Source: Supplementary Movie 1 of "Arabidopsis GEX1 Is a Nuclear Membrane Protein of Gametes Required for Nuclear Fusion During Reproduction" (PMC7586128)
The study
The authors ask what GEX1, a membrane protein related to the yeast karyogamy protein Kar5, does in Arabidopsis thaliana reproduction, using mutants, electron microscopy and a GFP-tagged version of the protein.

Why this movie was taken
To follow tagged GEX1 while the female gametophyte develops inside the ovule. Ovules were dissected from stage 12 flowers of otherwise wild-type plants and kept in culture medium; imaging started at the four-nucleate stage. Left panel, green: GFP-GEX1 driven by the GEX1 promoter. Right panel, magenta: HISTONE H2B-tdTomato driven by the RPS5A promoter, which marks nuclei. Two independent ovules (#1, #2) are shown; the first frame is labelled #1 and the last #2, so the clock should restart between them. Spinning-disk confocal, 21 z-planes 1 µm apart, every 5 min. The printed time (h:min) counts from metaphase of the third mitotic division; it reads -01:05 in the first frame and 18:00 in the last. Scale bar 25 µm.

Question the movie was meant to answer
When and where, if at all, does GFP-GEX1 signal appear in the developing female gametophyte?

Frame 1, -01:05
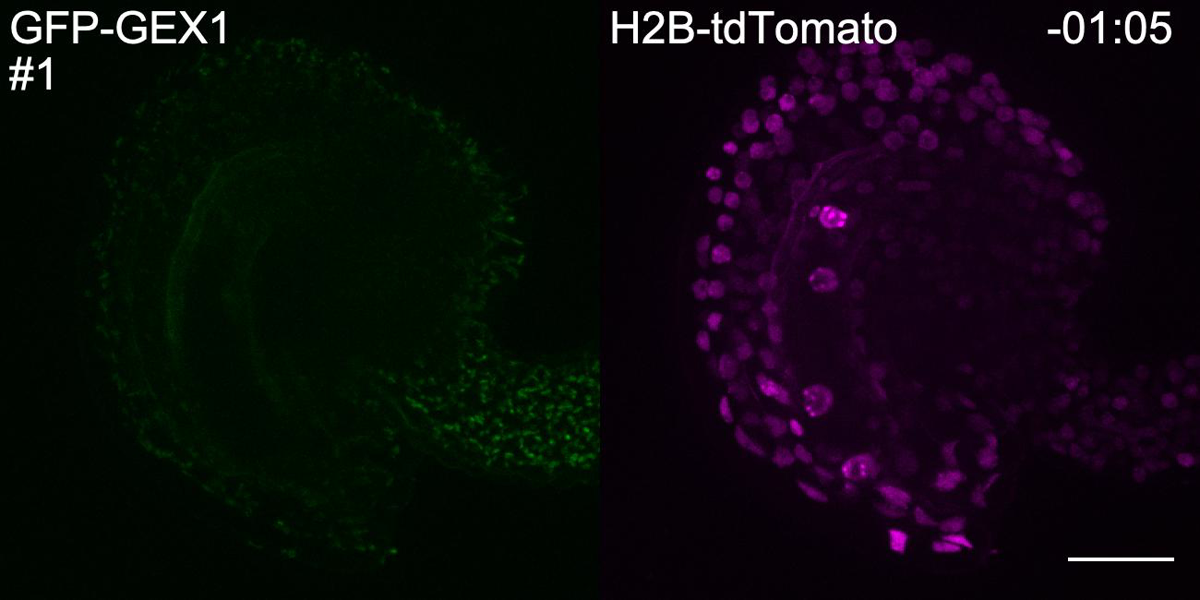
The Arabidopsis female gametophyte is a haploid cell buried in the ovule's integuments, and here it is a syncytium about an hour before its third and last mitosis. That division normally takes four nuclei to eight. Walls then partition the sac into an egg cell, two synergids, three antipodals and a central cell, whose two polar nuclei meet and fuse before fertilisation. Yeast Kar5 acts in nuclear-envelope fusion, so the movie asks whether GEX1 is made in the sac, in which cells, and whether early enough to serve polar nuclear fusion.

H2B-tdTomato shows four large gametophytic nuclei, two toward the chalazal end and two toward the micropylar end, separated by a dark gap probably occupied by the large central vacuole. Their chromatin is patchy with bright foci, which could be chromocentres or early condensation before mitosis; no metaphase plates are visible. Smaller nuclei around them belong to the integuments and funiculus.

No clear GFP-GEX1 signal surrounds any of the four nuclei. The puncta in the funiculus and outer ovule layers are probably plastid autofluorescence, and the faint line bordering the sac appears in both channels, suggesting wall or cuticle autofluorescence. The sac therefore starts with no detectable GEX1.

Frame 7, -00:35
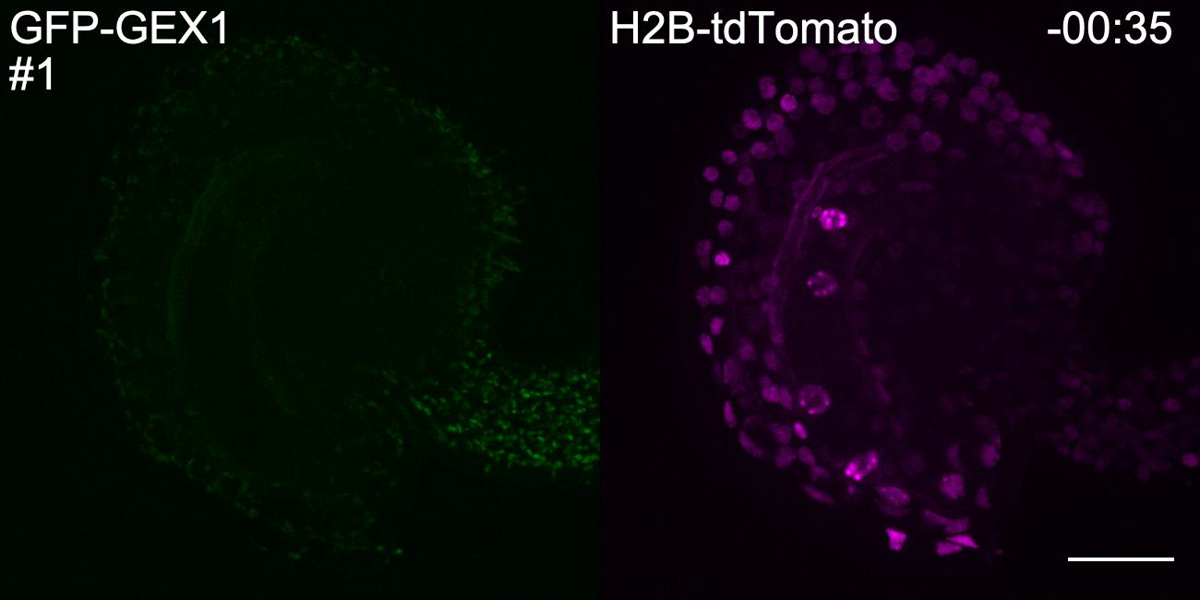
The four gametophytic nuclei appear to be entering prophase of the third mitosis, condensing their chromatin while still in interphase-like positions. The micropylar-most nucleus changes most: over half an hour it narrows into an elongated body and its H2B-tdTomato gathers into bright clumps. The chalazal-most nucleus is also strongly clumped, and the two inner nuclei show sharper foci around a darker interior, probably the nucleolus. This favours mitotic condensation over static chromocentres, though chromocentres probably contribute to the foci. None has formed a metaphase plate, as expected with 35 minutes left on the clock.

Nuclei in a syncytium share cytoplasm and hence cell-cycle regulators, which probably explains why all four progress together. The outer two look more condensed, but differences in depth or orientation could exaggerate this.

No GFP-GEX1 rim or network appears around any nucleus, so the sac approaches division without detectable GEX1. The border line fades in the GFP channel, which fits bleaching autofluorescence.

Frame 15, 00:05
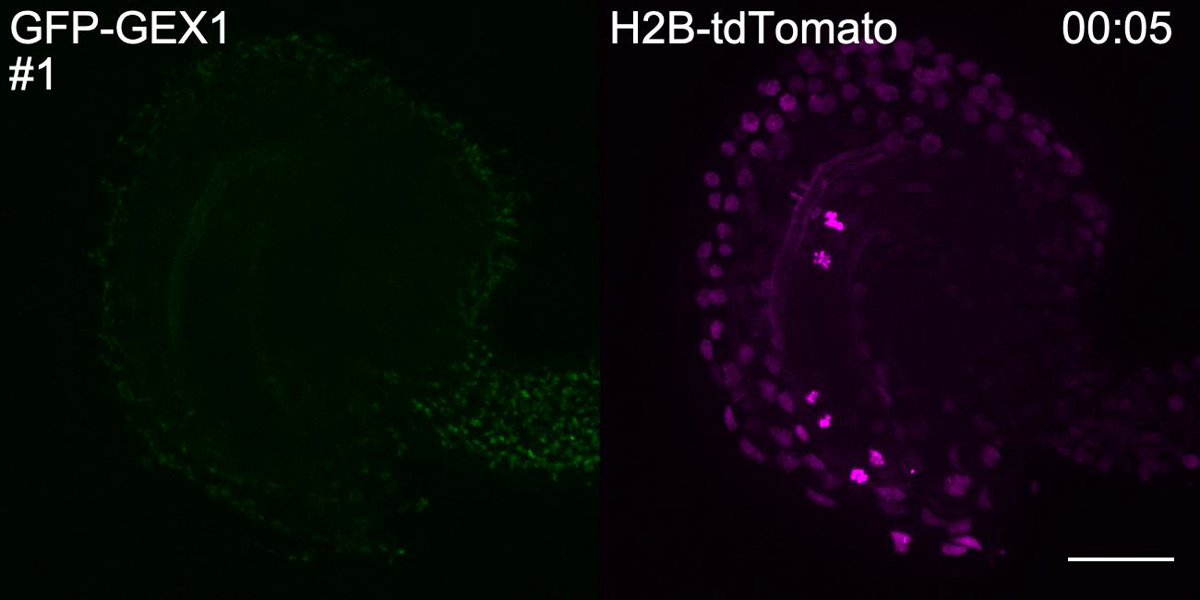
The gametophyte carries out its third mitosis almost synchronously. The four nuclei condense slowly and keep their rounded outlines until ten minutes before metaphase. By -00:05 all four have collapsed into condensed chromosomes, presumably after nuclear envelope breakdown: the outer two as tight masses, the inner two as looser clusters that tighten by 00:00. This confirms the prophase reading, and the stronger condensation of the outer two gave them a lead of a few minutes at most.

Five minutes later, both micropylar nuclei have separated into paired H2B-tdTomato masses, so they are in anaphase. The inner pair lies roughly along the sac's long axis and the outer pair more across it; in Arabidopsis, the former typically supplies egg and polar nuclei, the latter the synergids. The chalazal nuclei are less clearly split: one is lobed, the other a cluster of dots, perhaps because they lag slightly or their spindles point through the imaging depth.

An integument cell also divides, suggesting healthy tissue. GFP-GEX1 remains undetectable in the sac through anaphase.

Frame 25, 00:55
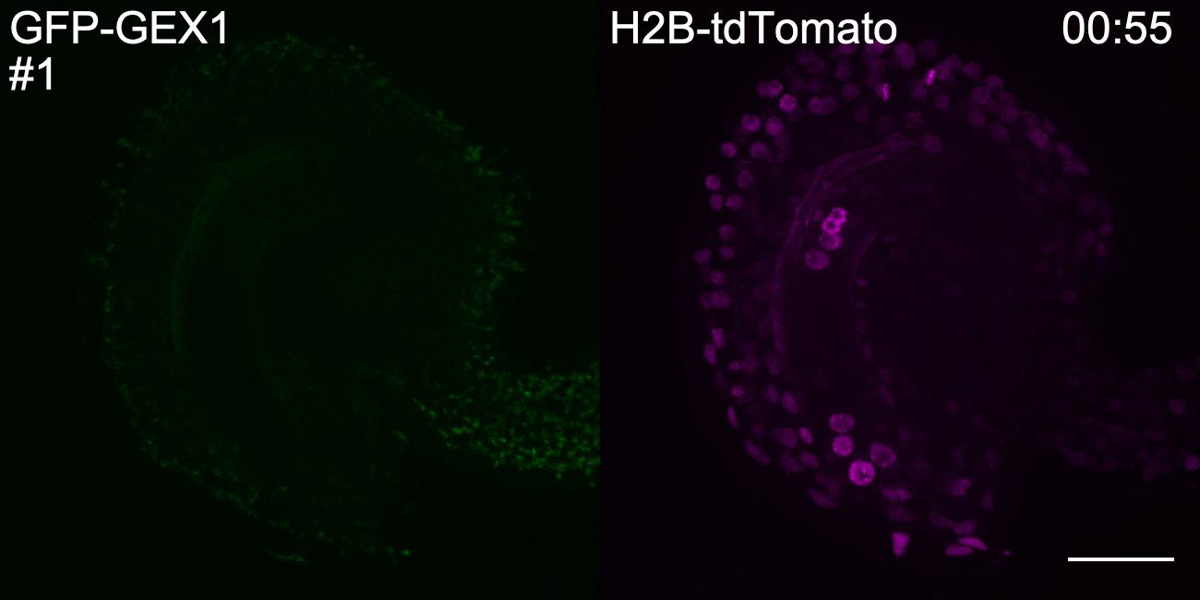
The gametophyte has completed its third mitosis and is rebuilding eight interphase nuclei, four at each end. By 00:15 both groups already contain rounded daughters, so any chalazal lag was under ten minutes. Over the next 40 minutes the H2B-tdTomato masses spread and dim into larger nuclei, several with dark centres that are probably reforming nucleoli. That fits chromatin decondensation and import-driven swelling inside new envelopes.

The daughters now begin to differ. The innermost chalazal nucleus is larger and dimmer than its three clustered neighbours, suiting a future polar nucleus. The innermost micropylar nucleus, probably the other polar, moves about 8 µm toward the micropylar group and draws close to its presumed sister, the likely egg nucleus. The polar candidates are therefore not converging yet. Cytoskeletal transport or vacuole expansion could drive this; walls are unlabelled, so cellularisation cannot be timed.

Integument cells keep dividing, one passing from metaphase to anaphase within five minutes. No GFP-GEX1 appears around the new nuclei, so envelope reassembly after mitosis proceeds without detectable GEX1.

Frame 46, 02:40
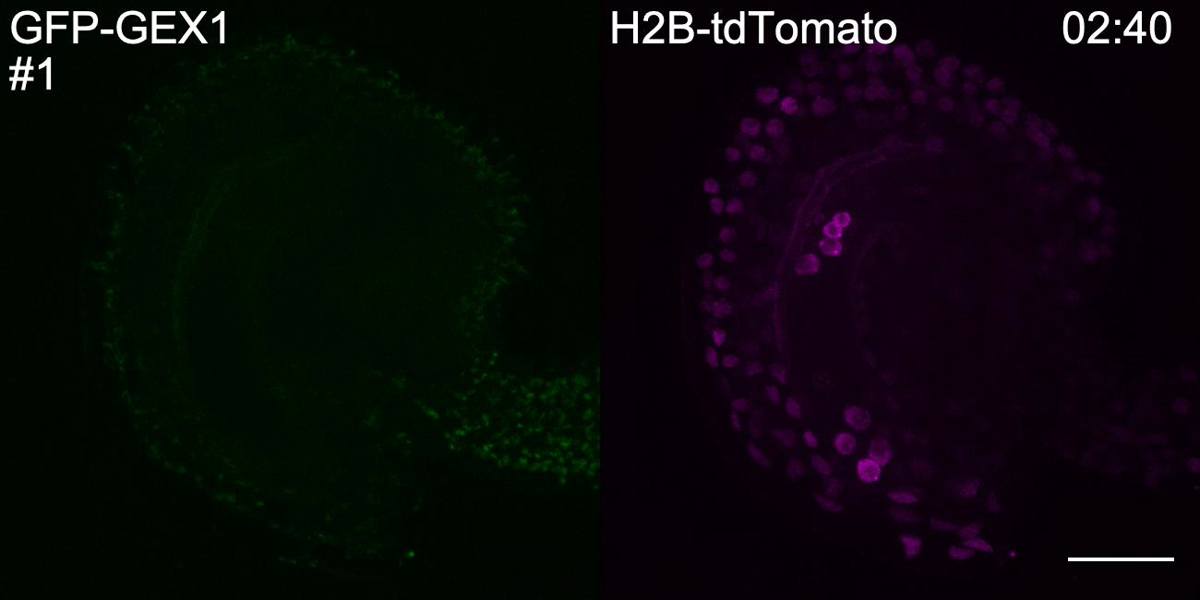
The gametophyte's eight nuclei are now in a post-mitotic positioning phase, with the two polar candidates the most mobile. The innermost micropylar nucleus leaves its presumed sister, the likely egg nucleus, reaching about 10 µm centre to centre by 02:05, then drifts partly back. Its earlier approach to that sister was therefore transient. The innermost chalazal nucleus shifts slightly toward the micropyle, then after 02:05 sideways toward the sac's outer-curve wall, becoming less round, while the three presumed antipodal nuclei stay in their row. The polar candidates remain nearly 40 µm apart, so these are local movements, not convergence.

Cytoskeletal pulling within thin peripheral cytoplasm around the central vacuole probably moves the polar nuclei, whereas newly formed walls may hold the others; neither is labelled. The two presumed synergid nuclei now overlap, perhaps only in projection.

No GFP-GEX1 appears in any part of the sac, so these movements begin without detectable GEX1.

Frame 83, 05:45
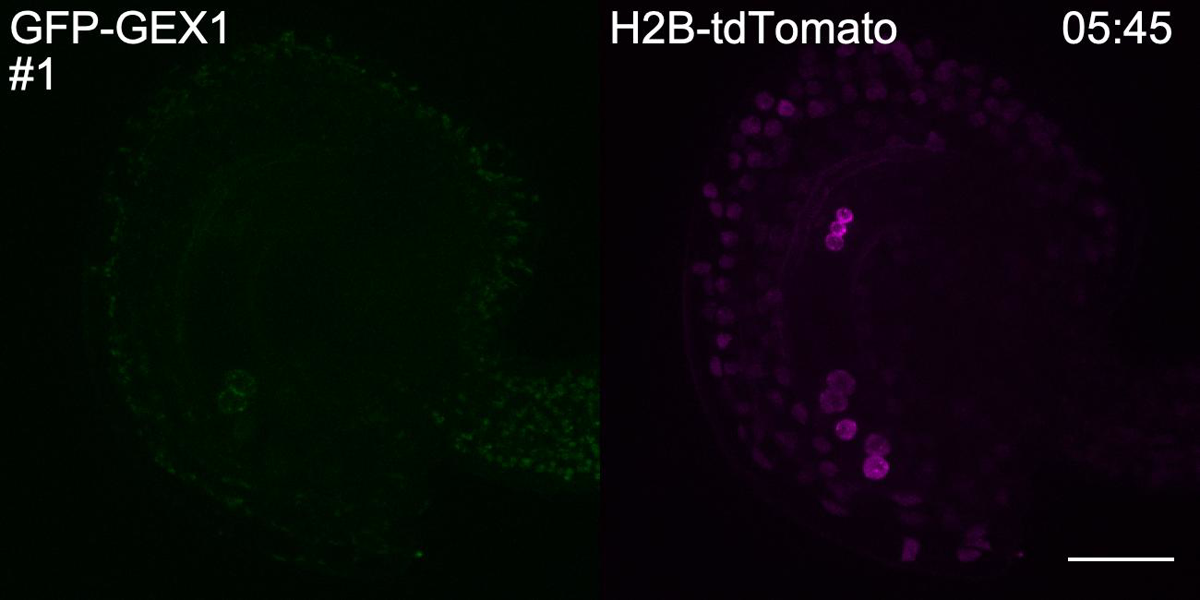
The central cell brings its polar nuclei together, and GFP-GEX1 first becomes detectable on them shortly before they touch. The chalazal polar nucleus does most of the travelling: it creeps about 8 µm until 04:15, then covers roughly 10 µm in the next half hour, often with a tapered outline that suggests cytoskeletal pulling. Its partner moves about 5 µm early on and then waits near the egg nucleus. They touch at about 05:00, while the egg, synergid and antipodal nuclei largely hold position.

GFP-GEX1 rises above background on the waiting micropylar polar nucleus from about 04:30 and forms a faint speckled rim there by 04:50, when a gap of a few micrometres still separates the pair; the arriving nucleus is fainter. By 05:05 both have outlines, with a bright line where they meet, and these brighten to 05:45. They trace the nuclear borders, which fits the nuclear envelope or closely apposed ER. No other gametophytic nucleus shows a rim, although a faint, evenly filled haze is growing over the egg nucleus. Detectable GEX1 therefore does not wait for contact, and synthesis must start earlier still, since GFP needs time to mature. H2B-tdTomato still shows two lobes, so the nuclei touch or overlap but have not visibly fused.

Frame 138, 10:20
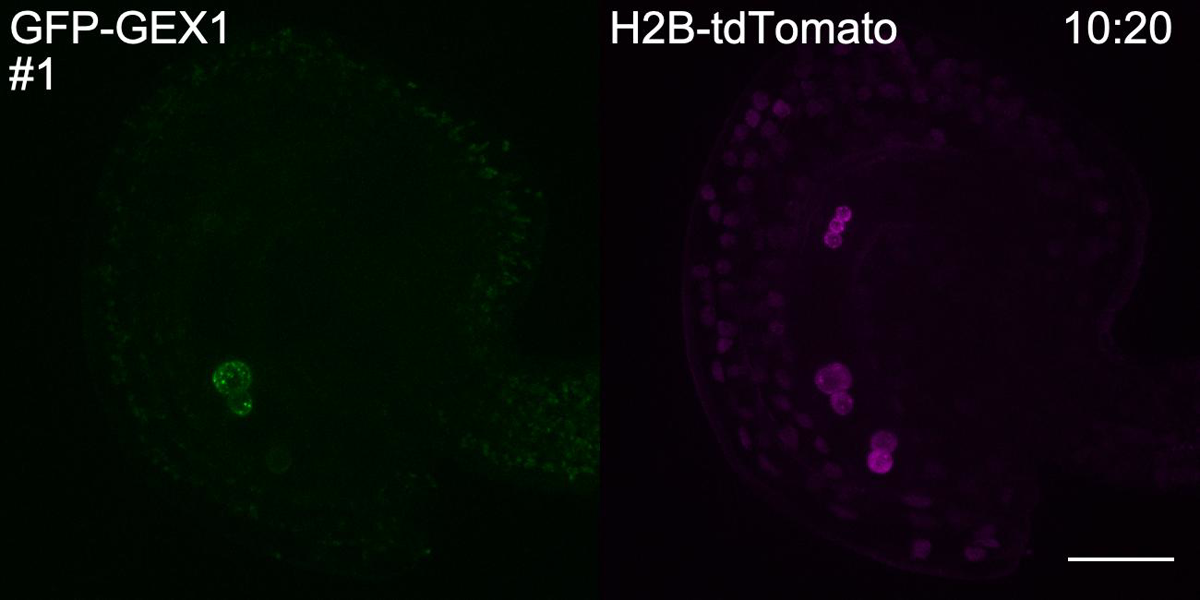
The central cell appears to complete polar nuclear fusion, with GFP-GEX1 already on both nuclei beforehand. The touching pair turns side by side by about 06:45, becomes a broad, notched body at 08:05-08:45, and is one round, larger nucleus by 09:00-09:15, still so at 10:20. GFP-GEX1 brightens several-fold meanwhile, and its two outlines give way to one ring with bright puncta, making simple overlap unlikely. The puncta could be ER or envelope subdomains. Accumulation before merging suits a Kar5-like role in envelope fusion but does not prove it.

The egg nucleus is the next to gain clear GFP-GEX1. Its haze strengthens steadily while its H2B-tdTomato stays level, a spot appears by 07:30, and a rim with two bright spots by 08:30. It moves about 6 µm and touches the polar pair by about 07:10, before the pair merges; GEX1 there could prepare it for karyogamy with sperm. One synergid nucleus carries a very faint, evenly filled haze that more than doubles without forming a clear rim. Equally H2B-tdTomato-bright antipodals barely change, arguing against simple channel bleed-through and leaving weak synergid GEX1 possible.

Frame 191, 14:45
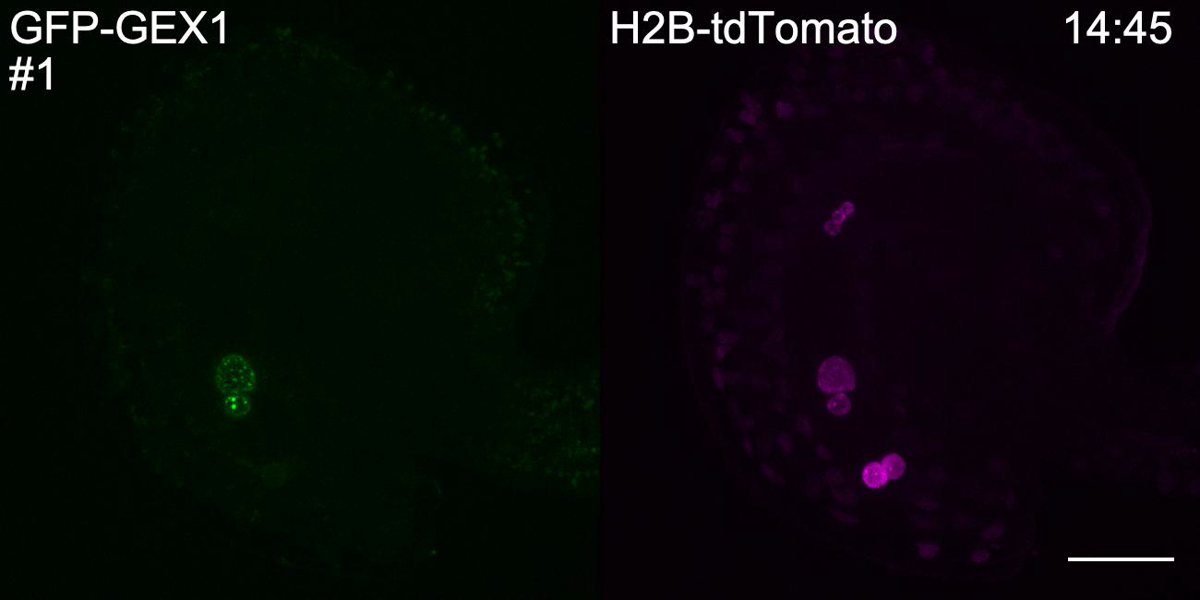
The female gametophyte has settled into its mature arrangement, and detectable GFP-GEX1 persists long after the polar nuclei fuse. The central cell keeps one large nucleus, about 9-10 µm across, with no return to two lobes, so fusion holds. Its GFP-GEX1 is speckled over the surface, perhaps reflecting clustering in envelope or ER subdomains. Total signal on the central cell and egg nuclei rises slightly until about 11:20 and then levels off. The egg nucleus stays beside it and carries a few especially bright, shifting GFP-GEX1 spots, two of them dominant by 14:45. Retention in both gametes fits readiness for sperm nuclear fusion, though slow protein turnover could also explain it.

The synergid nuclei stand fully apart by 12:00 and then overlap again, so they still move, probably within separate cells. The haze on the brighter one strengthens only slightly and stays filled, without a rim, while that nucleus's H2B-tdTomato brightens by more than a third, so bleed-through could supply this late increase. The antipodal nuclei look smaller and their H2B-tdTomato falls by about a quarter. Because the synergids brighten over the same hours, uniform bleaching cannot be the whole cause; early antipodal decline is possible, but so is a depth shift.

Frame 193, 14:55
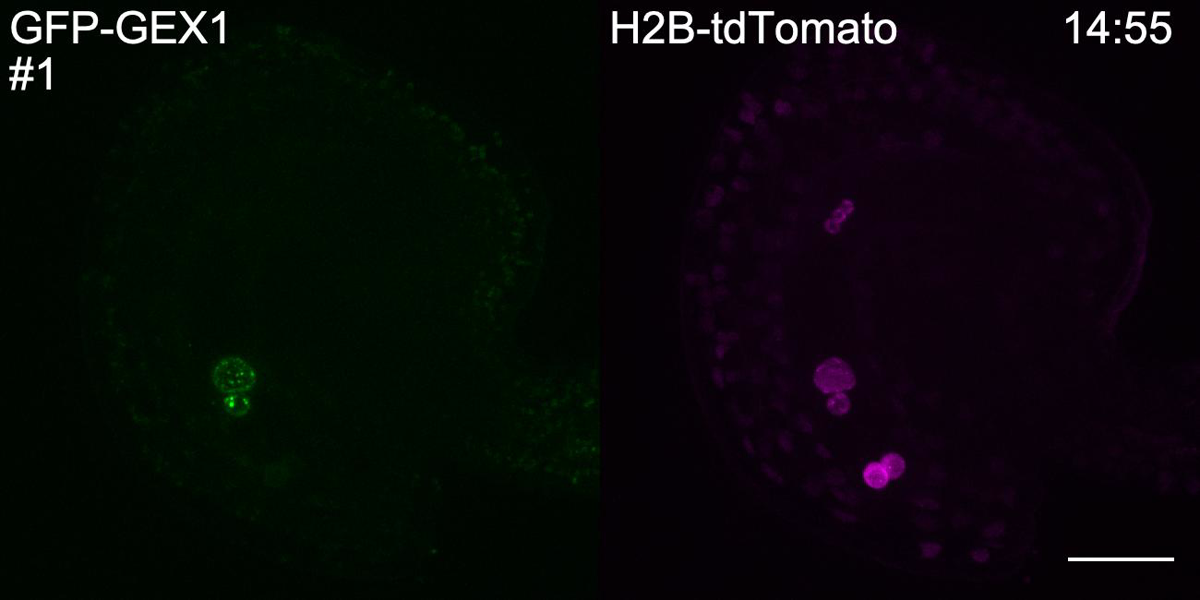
The mature gametophyte holds steady over these ten minutes. The fused central cell nucleus and the egg nucleus stay in contact, the two synergid nuclei still overlap, and the antipodal nuclei keep their row at the chalazal end.

GFP-GEX1 stays on the central cell and egg nuclei at similar overall strength, so this is maintenance of an existing pool rather than a new burst of accumulation. Within that pool, the two dominant spots on the egg nucleus keep their place on its central-cell side and only draw slightly closer together, with a weaker patch across from them. The finer speckles on the central cell nucleus rearrange more from one image to the next. The brightest GEX1 patches therefore last at least this long, whereas the smaller ones may drift within the envelope or adjoining ER, or change as the nucleus turns slightly. The central cell nucleus becomes slightly broader and looks flattened toward the egg, which suggests a soft envelope under gentle cytoskeletal or vacuolar forces, though the change is small.

The antipodals still show no GFP-GEX1 rim, and the synergid haze remains too faint to interpret.

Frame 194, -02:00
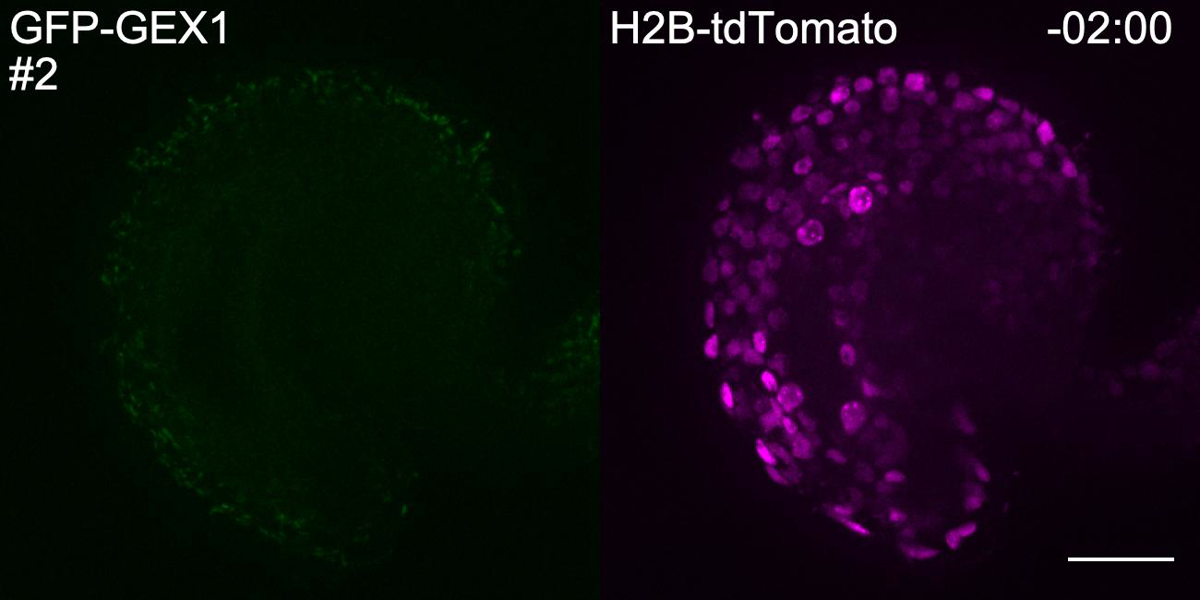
The movie now turns to a second ovule, whose gametophyte is again a four-nucleate syncytium, two hours before its third mitosis. Nothing here continues from the first ovule; this is an independent test of when GEX1 appears.

H2B-tdTomato shows two large, round gametophytic nuclei at the chalazal end and two toward the micropyle, with the probable central vacuole between them. Their chromatin lies mostly around a darker interior, probably the nucleolus, with a few bright foci. At this distance from metaphase the foci are more likely interphase chromocentres than mitotic condensation. The micropylar pair sits roughly side by side across the sac, so nuclear placement before mitosis probably need not be identical between ovules.

No GFP-GEX1 rim surrounds any of the four nuclei. Puncta recur in the outer integument, supporting plastid autofluorescence rather than GEX1. This second sac therefore also begins without detectable GEX1, matching the first at the same stage.

